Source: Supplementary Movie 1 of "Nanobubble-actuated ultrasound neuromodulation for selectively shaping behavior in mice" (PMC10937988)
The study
The authors make PEG-coated gas vesicles (PGVs), gas-filled protein nanobubbles purified from the cyanobacterium Anabaena flos-aquae, and test what low-intensity ultrasound does to neurons when PGVs are present, in culture and in the mouse brain.

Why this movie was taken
It belongs to the culture tests. Primary cortical neurons from embryonic day 18 rats grow on a soft polyacrylamide gel and are loaded with the calcium dye Fluo-4 AM (green, brighter when calcium rises). PGVs (0.8 nM) are not labelled; they were mixed into the medium just before stimulation. Five ultrasound pulses (1.0 MHz, 0.20 MPa) are given; the text gives an interval of 10 s between pulses, each a train of 300 bursts at 1 kHz. Single panel, widefield fluorescence. Imaging was at 1 or 2 frames per second; which rate applies here, the playback speed and the times of the pulses are not stated. No clock, pulse marker or scale bar is visible in the first and last frames.

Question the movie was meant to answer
Does calcium in the neurons change during a series of ultrasound pulses with PGVs present, and if so, how and in which cells?

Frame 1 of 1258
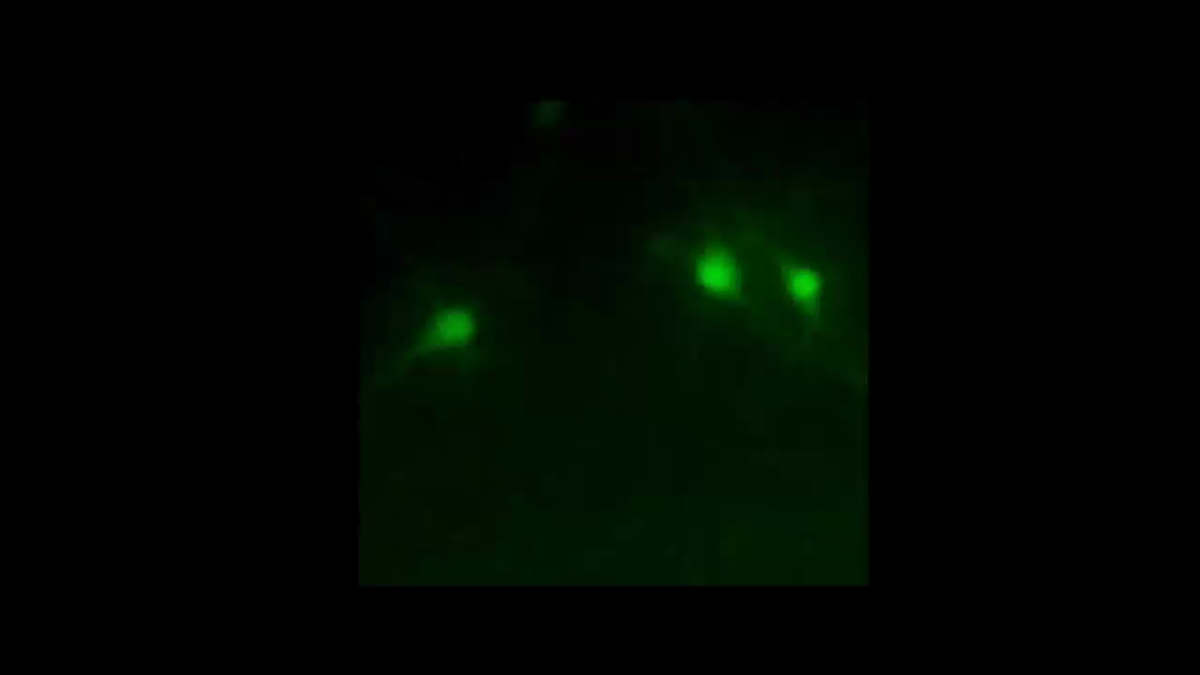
These cortical neurons keep their cytosolic calcium very low, known from other work to be around 100 nM against a millimolar concentration outside, by pumping it out of the cell and into the endoplasmic reticulum. Opening calcium-permeable channels, whether gated by voltage, glutamate or membrane tension, therefore lets calcium rush in, and Fluo-4 brightens as it binds the ion. The experiment asks whether ultrasound can trigger this when gas vesicles surround the cells. Their gas is far more compressible than water, so the unlabelled PGVs probably turn the pressure wave into local force on the membrane; the soft gel gives the cells a compliant footing closer to brain tissue than glass.

Three neurons hold clear Fluo-4 signal in their cell bodies, two of them close neighbours and a third standing apart, dimmer, with a tapering neurite. A fourth, faint patch at the field's edge may be another cell, out of focus or poorly loaded. The neurites barely show, as expected where thin processes contain little dye. The somata are probably near baseline, but one frame cannot establish that: Fluo-4 brightness also depends on dye loading and cell thickness, so the brighter pair need not have higher calcium. Each cell must be compared with itself over time.

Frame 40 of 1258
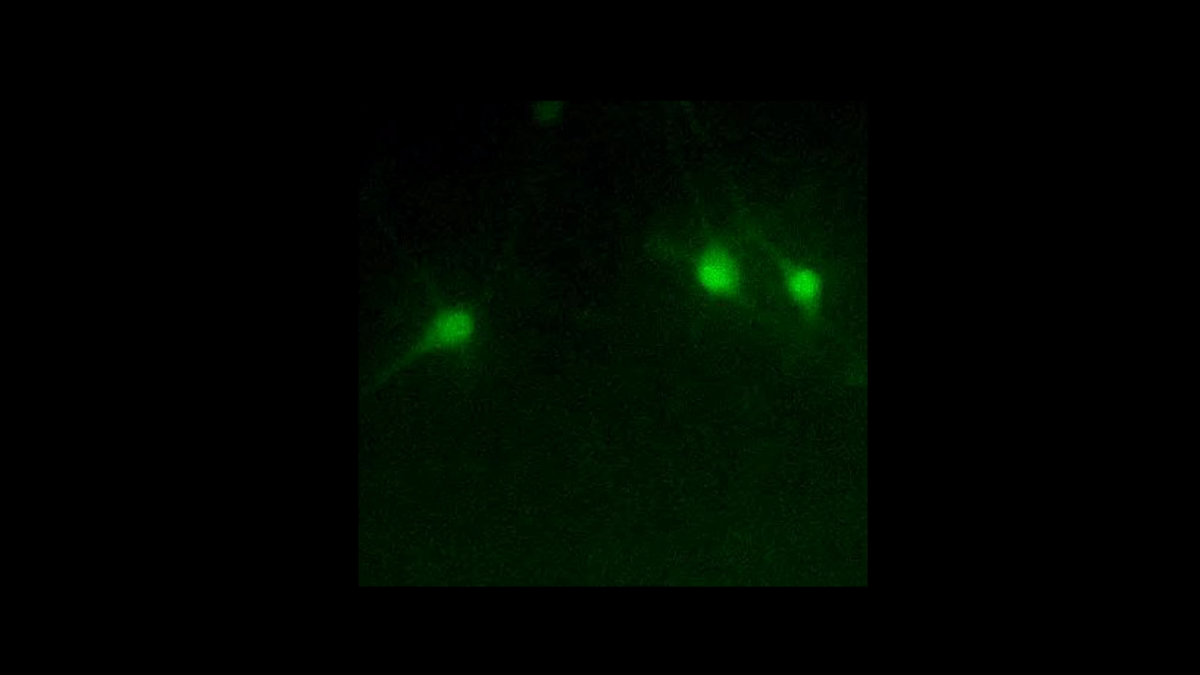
The neurons are holding their cytosolic calcium steady: Fluo-4 in the close pair stays within about 3% of its starting level, and neither the isolated neuron nor the faint edge cell brightens once the coarse opening image has settled over the first dozen frames. Influx and extrusion are therefore probably in balance, with no sign of spontaneous network bursting, which in cultured cortical neurons often lifts calcium in many cells together. This stretch can serve as a provisional baseline, though without a pulse marker it could also include a pulse that drew no visible response.

The neurites now stand out better, including the long taper of the isolated neuron and fine processes around the neighbouring pair, but this mostly reflects poor compression of the opening frame, which smoothed fine detail and slightly understated the dimmer cells. That corrects my first note: low dye content in thin processes was only part of why they barely showed. The cells also keep their shape and position, with no swelling or detachment.

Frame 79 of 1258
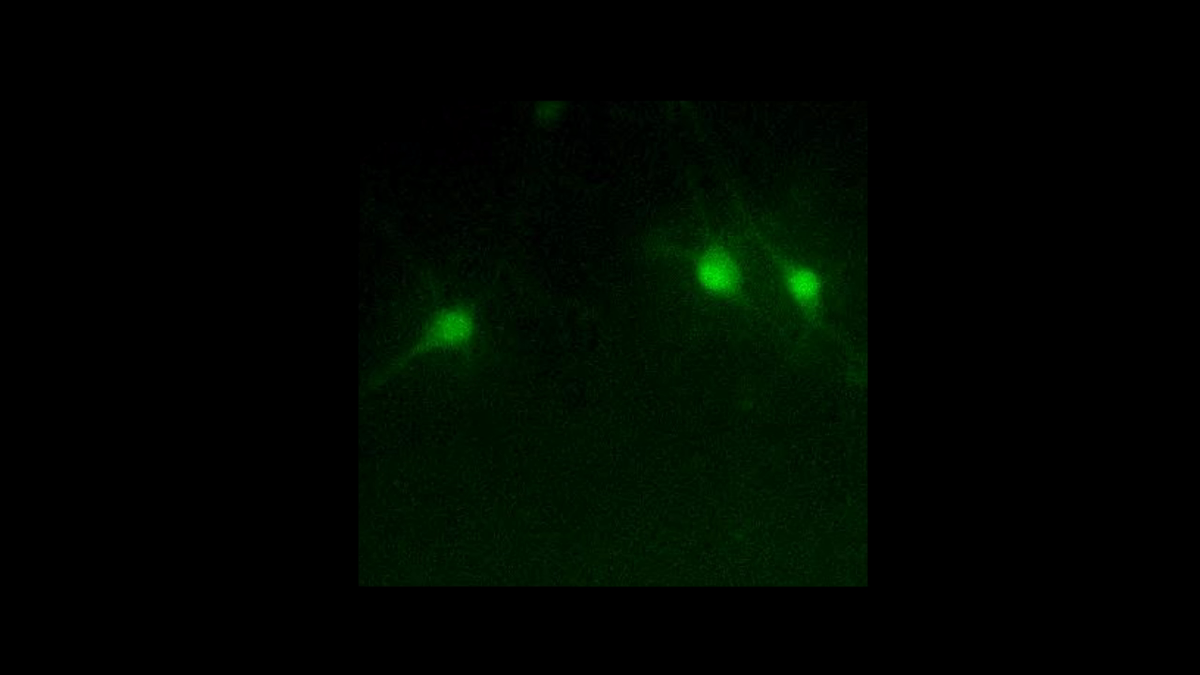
The neurons are still at rest: Fluo-4 in the three somata and in the faint cell at the field's edge varies no more than the flicker between neighbouring frames. The processes around the close pair and the isolated neuron's taper fade in and out slightly without any signal travelling along them, so this is not evidence of calcium entering neurites.

If the PGVs were already in the medium, as the protocol implies, their presence alone is not visibly raising somatic calcium here. Steady dye signal also argues against marked leakage through damaged membranes or strong bleaching, which strengthens the provisional baseline. A few isolated action potentials, or calcium entry confined to thin processes, could still escape detection at this imaging rate and contrast. Because pulse times are unknown, the quiet could mean that ultrasound has not begun or that an early pulse failed to raise calcium visibly.

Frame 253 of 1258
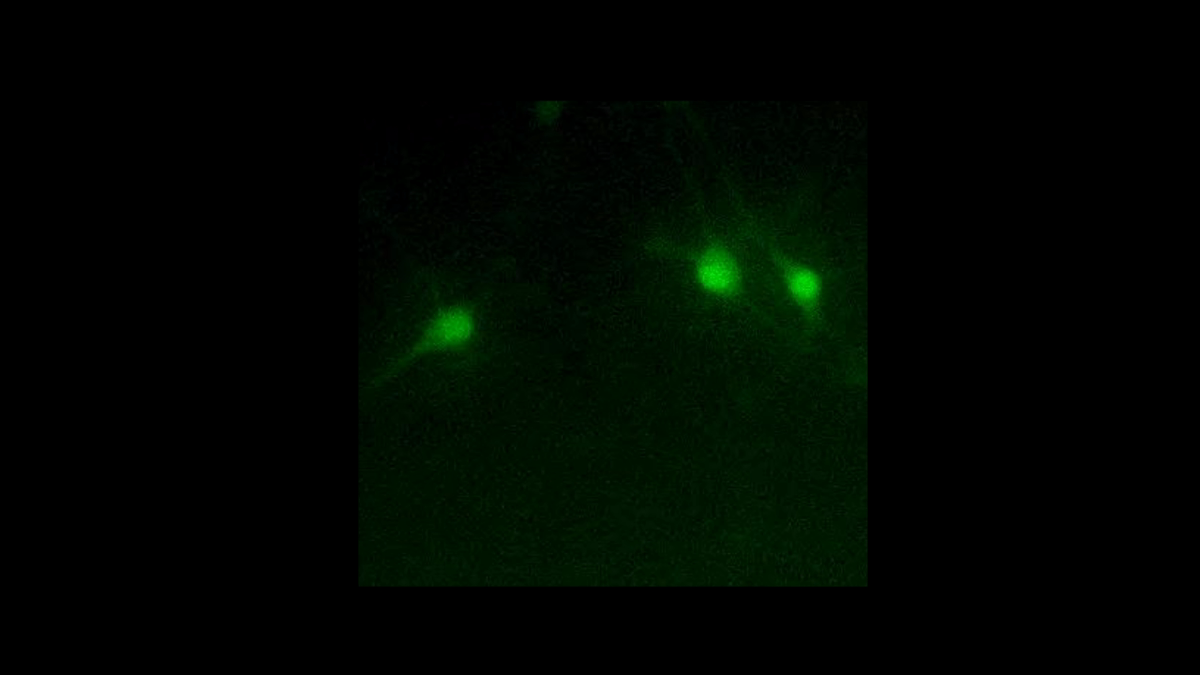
The neurons remain at rest: Fluo-4 in all three somata and in the faint edge cell stays within its earlier frame-to-frame flicker, with no sustained rise and no shared transient. The close pair's fine processes and the isolated neuron's taper vary only as faintly as before, with no wave moving toward a soma.

The longer quiet stretch makes spontaneous bursting a less likely source of any later synchronous rise, though it cannot rule it out, because cultured cortical networks can stay silent between bursts. It also shows no slow upward drift that would suggest calcium accumulating through a leaky membrane or failing extrusion. The camera image changes only once every eight or nine movie frames, so the cells have been followed through about 30 separate images, which is 15 to 30 s of rest at the stated 2 or 1 images per second.

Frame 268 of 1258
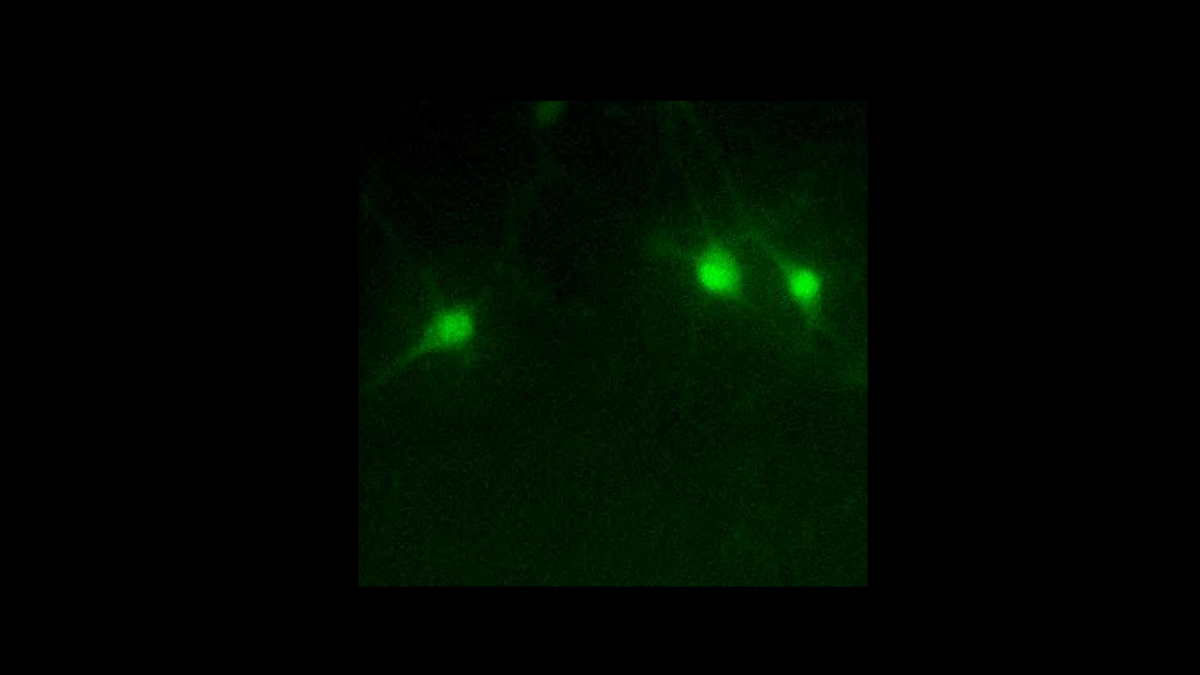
The neurons raise their cytosolic calcium together as ultrasound arrives: Fluo-4 is still at baseline when the "US ON" label appears, then in the very next camera image stands 17 to 21% above rest in all three somata, measured against their surroundings. The edge cell gains less light, but in proportion to its faint baseline its rise is at least as large. The isolated neuron's taper also brightens by over a third, so calcium probably rises in its neurite too; the finer processes are too faint to judge. The close pair begins to dim within the next image, so the peak is brief, although calcium stays well above rest after the label goes, as expected if clearance and dye unbinding outlast the 0.3 s burst train (300 bursts at 1 kHz).

The timing after a long quiet stretch favours a pulse-triggered response over a chance network burst. PGV-driven membrane force probably opens mechanosensitive channels, with depolarization then recruiting voltage-gated calcium channels. In other cortical cultures given ultrasound alone, blocking glutamate receptors barely changed the response (PMC8789820), so synaptic spread may not be needed. The somata keep their outlines, position and sharpness, making a focus shift a weaker explanation. The cell-free field brightens too, by only about 9%, so a general light change cannot account for the whole rise. This movie alone cannot separate the PGVs' contribution from that of ultrasound.

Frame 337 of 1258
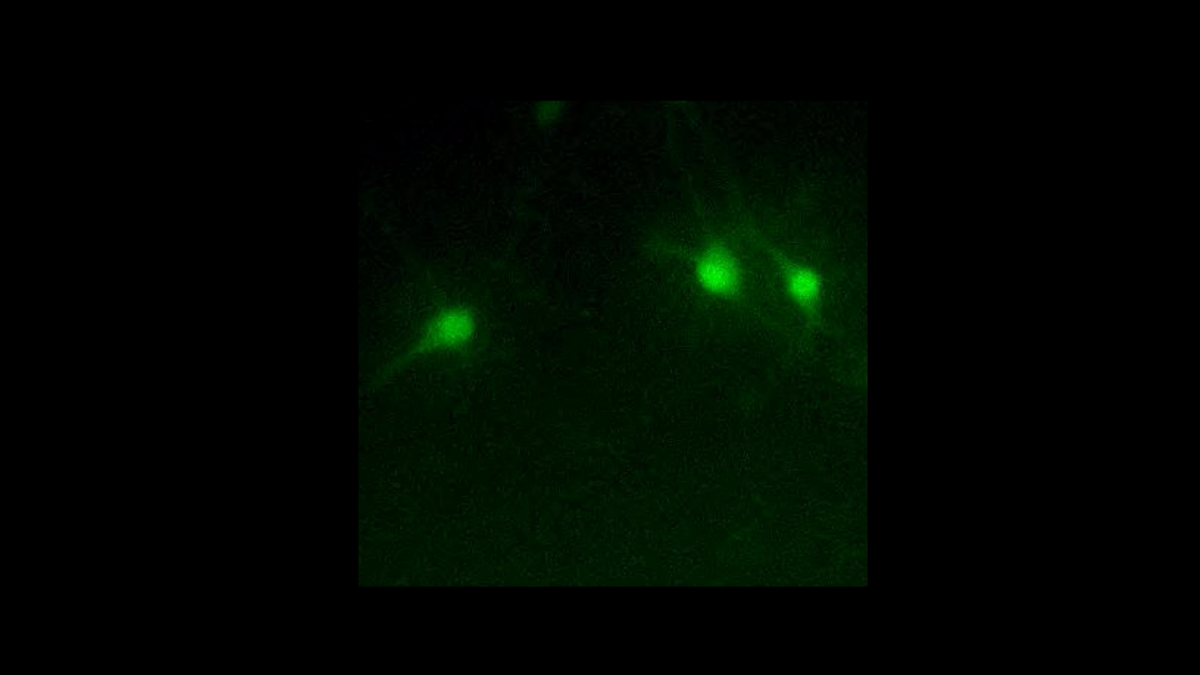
The neurons are already clearing the calcium they gained with the pulse. Fluo-4 in the somata falls step by step over about nine camera images, or 4 to 9 s at the stated imaging rates, from 17 to 21% above rest at the peak to about 9 to 13%. Each cell has thus lost roughly 40% of its rise. The edge cell dims too, and the isolated neuron's taper falls most of the way back. Thin neurites have a high surface-to-volume ratio and can extrude calcium faster than somata, which could explain the taper's quicker fall.

No new "US ON" label is visible here, so this is recovery in the absence of ultrasound. Pumping across the plasma membrane, uptake into the endoplasmic reticulum and mitochondrial buffering are the likely routes, slowed somewhat by calcium bound to the dye itself. A related study using uncoated gas vesicles also saw neuronal calcium return gradually toward baseline after a pulse (PMC8564444). The cells do not reach rest in this interval; whether residual influx, continued firing or simply too little time leaves them partly loaded cannot be told here. The somata keep their outlines, with no swelling or sudden dye loss to suggest gross membrane rupture.

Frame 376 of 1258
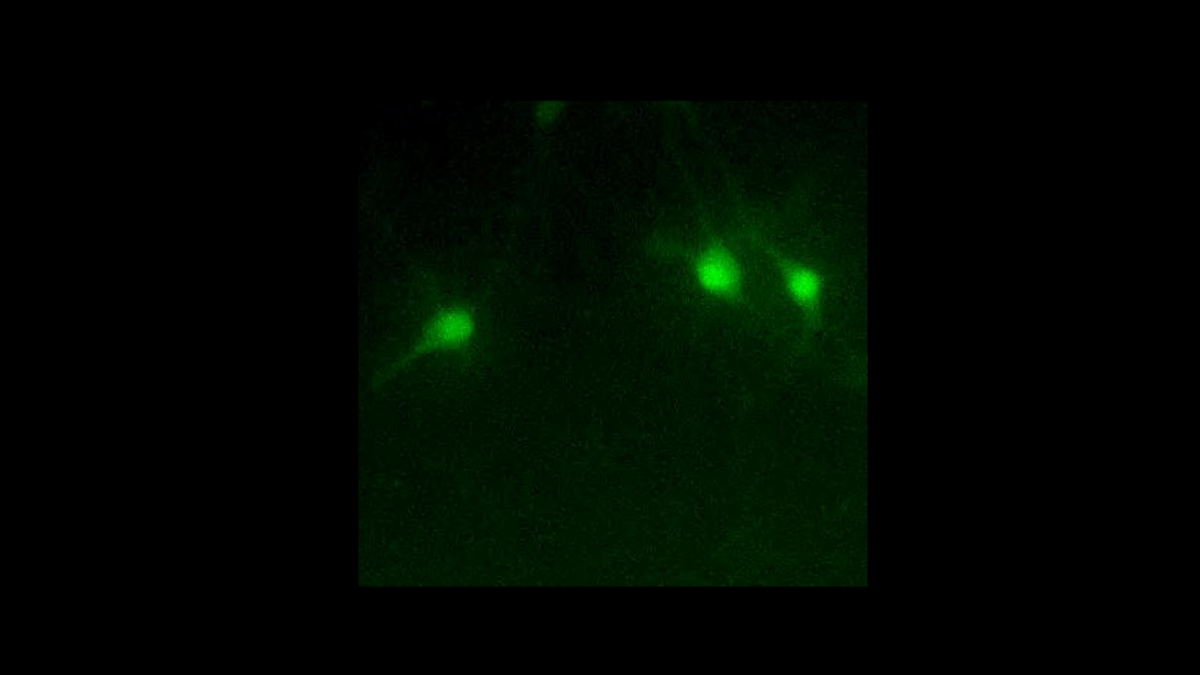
The neurons answer a second ultrasound pulse with a second calcium rise. Fluo-4 in the three somata had fallen to about 9 to 13% above rest; as the new "US ON" label shows it jumps, within one camera image, to 17 to 24%, matching or slightly exceeding the first peak. The edge cell rises too. Clearance resumes at once, and about 4 s later the somata are back to 11 to 16%.

The step is smaller than the first only because the cells start from a partly raised level; the peak is about the same. The response machinery therefore recovered within the gap: channels were available again, and enough PGVs remained near the cells. That fits the pressure used, since Anabaena gas vesicles collapse at roughly 0.44 to 0.6 MPa (PMC8564444), well above 0.20 MPa.

The two labels lie 84 movie frames apart and enclose ten camera images. If they mark pulses 10 s apart, imaging ran at 1 image per second and the movie shows about 8.4 frames per second, so each rise takes no more than about a second and each fall many seconds.

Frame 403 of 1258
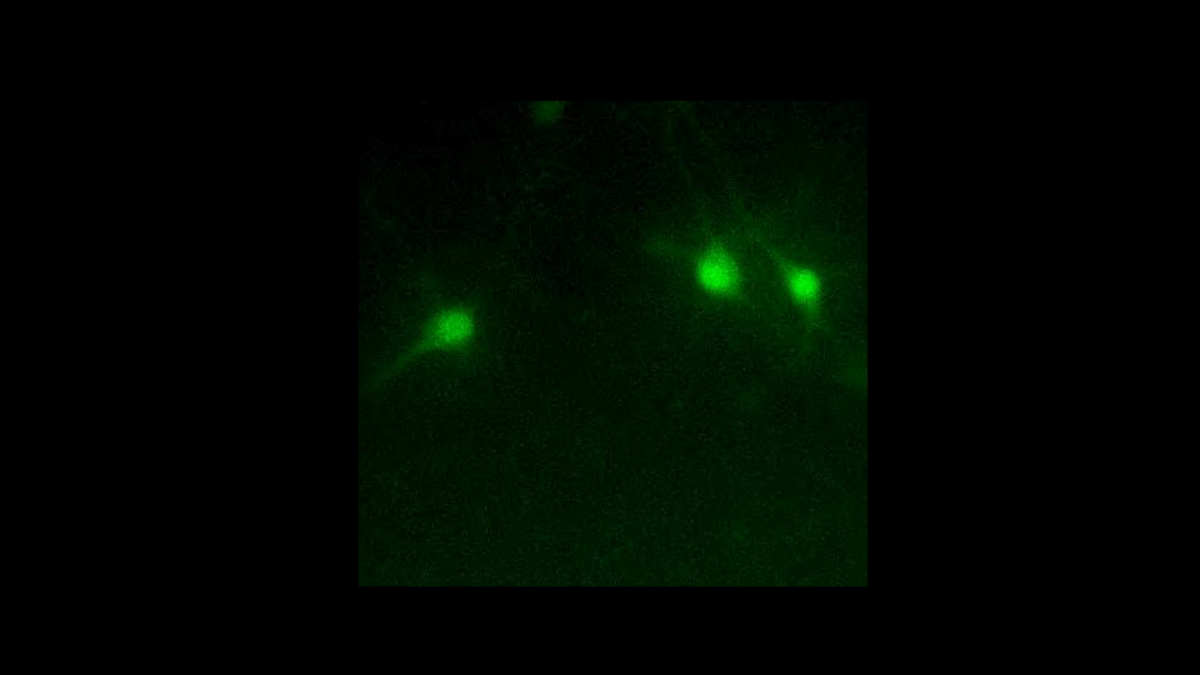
The neurons go on clearing the calcium from the second pulse, more slowly now: by about 7 s after it, Fluo-4 in the three somata has eased to about 11 to 15% above rest, and no new "US ON" label appears. The edge cell is too faint for changes this small to count.

The fall is steepest just after the peak and then flattens above the resting level. A fast phase followed by a slow one is common in neurons, where pumps and stores act quickly on a high load and mitochondria, which take up calcium during a rise, release it slowly afterwards; this movie does not show which process dominates. Residual influx or low-rate firing could also hold the tail up. Fluo-4 binds calcium with a dissociation constant given as about 0.35 µM, though a higher value has been measured with the AM-derived dye (PMC5072694). Since the signal falls from its peak promptly, the dye is not so saturated that it hides clearance, though it could still compress the peak.

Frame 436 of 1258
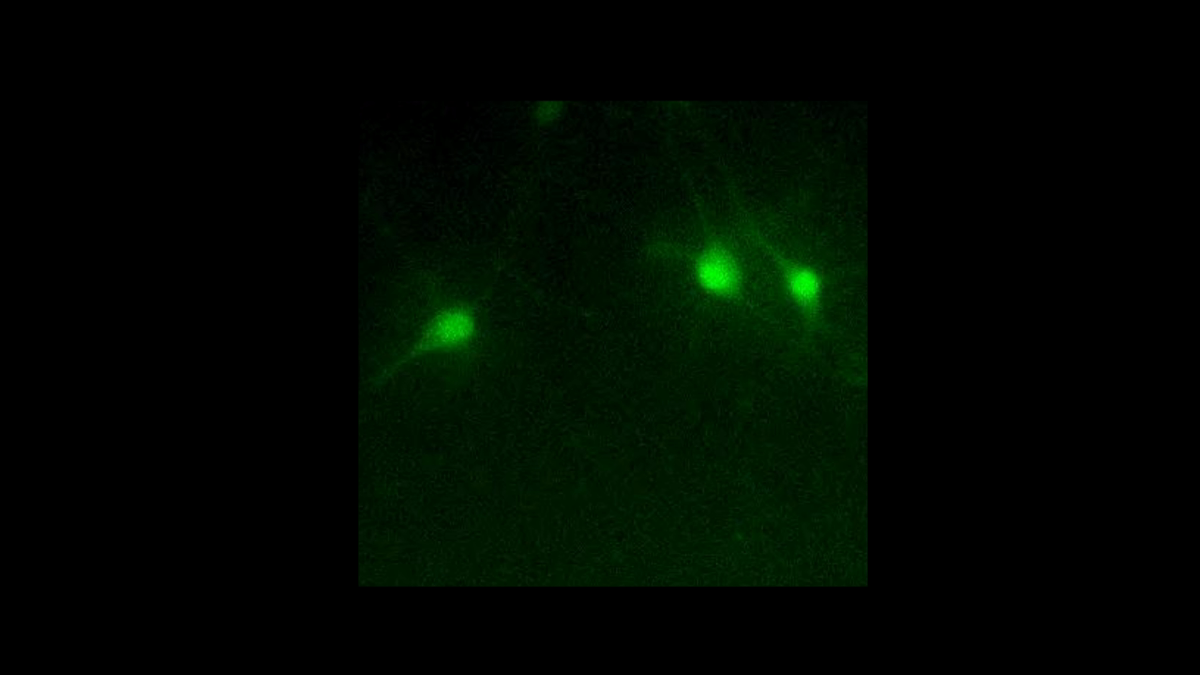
The neurons respond to a third ultrasound pulse: as the "US ON" label shows, Fluo-4 in the three somata jumps within one camera image from about 11 to 15% above rest to 17 to 23%, and the edge cell rises with them. Two cells are already dimming slightly by the current frame, about 1 s later. The isolated neuron's taper brightens again, so its neurite probably shares the response.

Three pulses have now each drawn a rise locked to the label, in the same cells and to nearly the same peak. Chance network bursts would be very unlikely to keep this timing, so ultrasound is driving the response. The even spacing of the labels fits the stated 10 s interval. The similar peaks could mean that each pulse opens a similar set of channels until a limit is reached, or that the dye response flattens near the top. The dimmer isolated neuron stops well below the display's maximum, so a display ceiling does not explain it.

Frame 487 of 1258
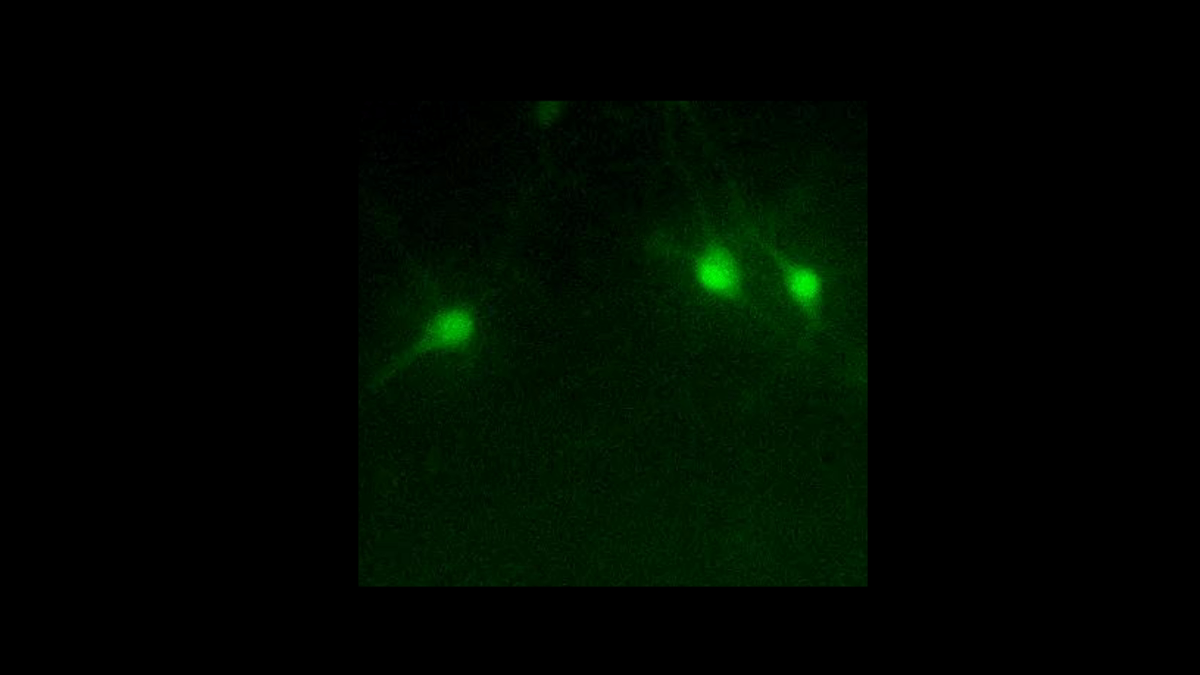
The neurons clear the third rise as they did the earlier ones: over about 6 s Fluo-4 in the three somata falls from 17 to 21% above rest to about 13 to 16%, and the edge cell dims too. No new "US ON" label is visible, so the fall again occurs without ultrasound.

Recovery is becoming less complete. At a similar time after the second pulse the somata had eased to about 11 to 15%; now the close pair in particular sits slightly higher. Pulses arriving before clearance is finished would stack up a residual load in this way, and mitochondria that have taken up calcium may be returning it more slowly with each round. Out-of-focus haze has also risen a little with each pulse, so part of the lifted floor in the raw image may not belong to these somata, although it remains after subtracting their surroundings. The somata keep their outlines and dye, so repeated calcium entry has caused no visible blebbing or gross rupture, though small or resealed pores could go unseen.

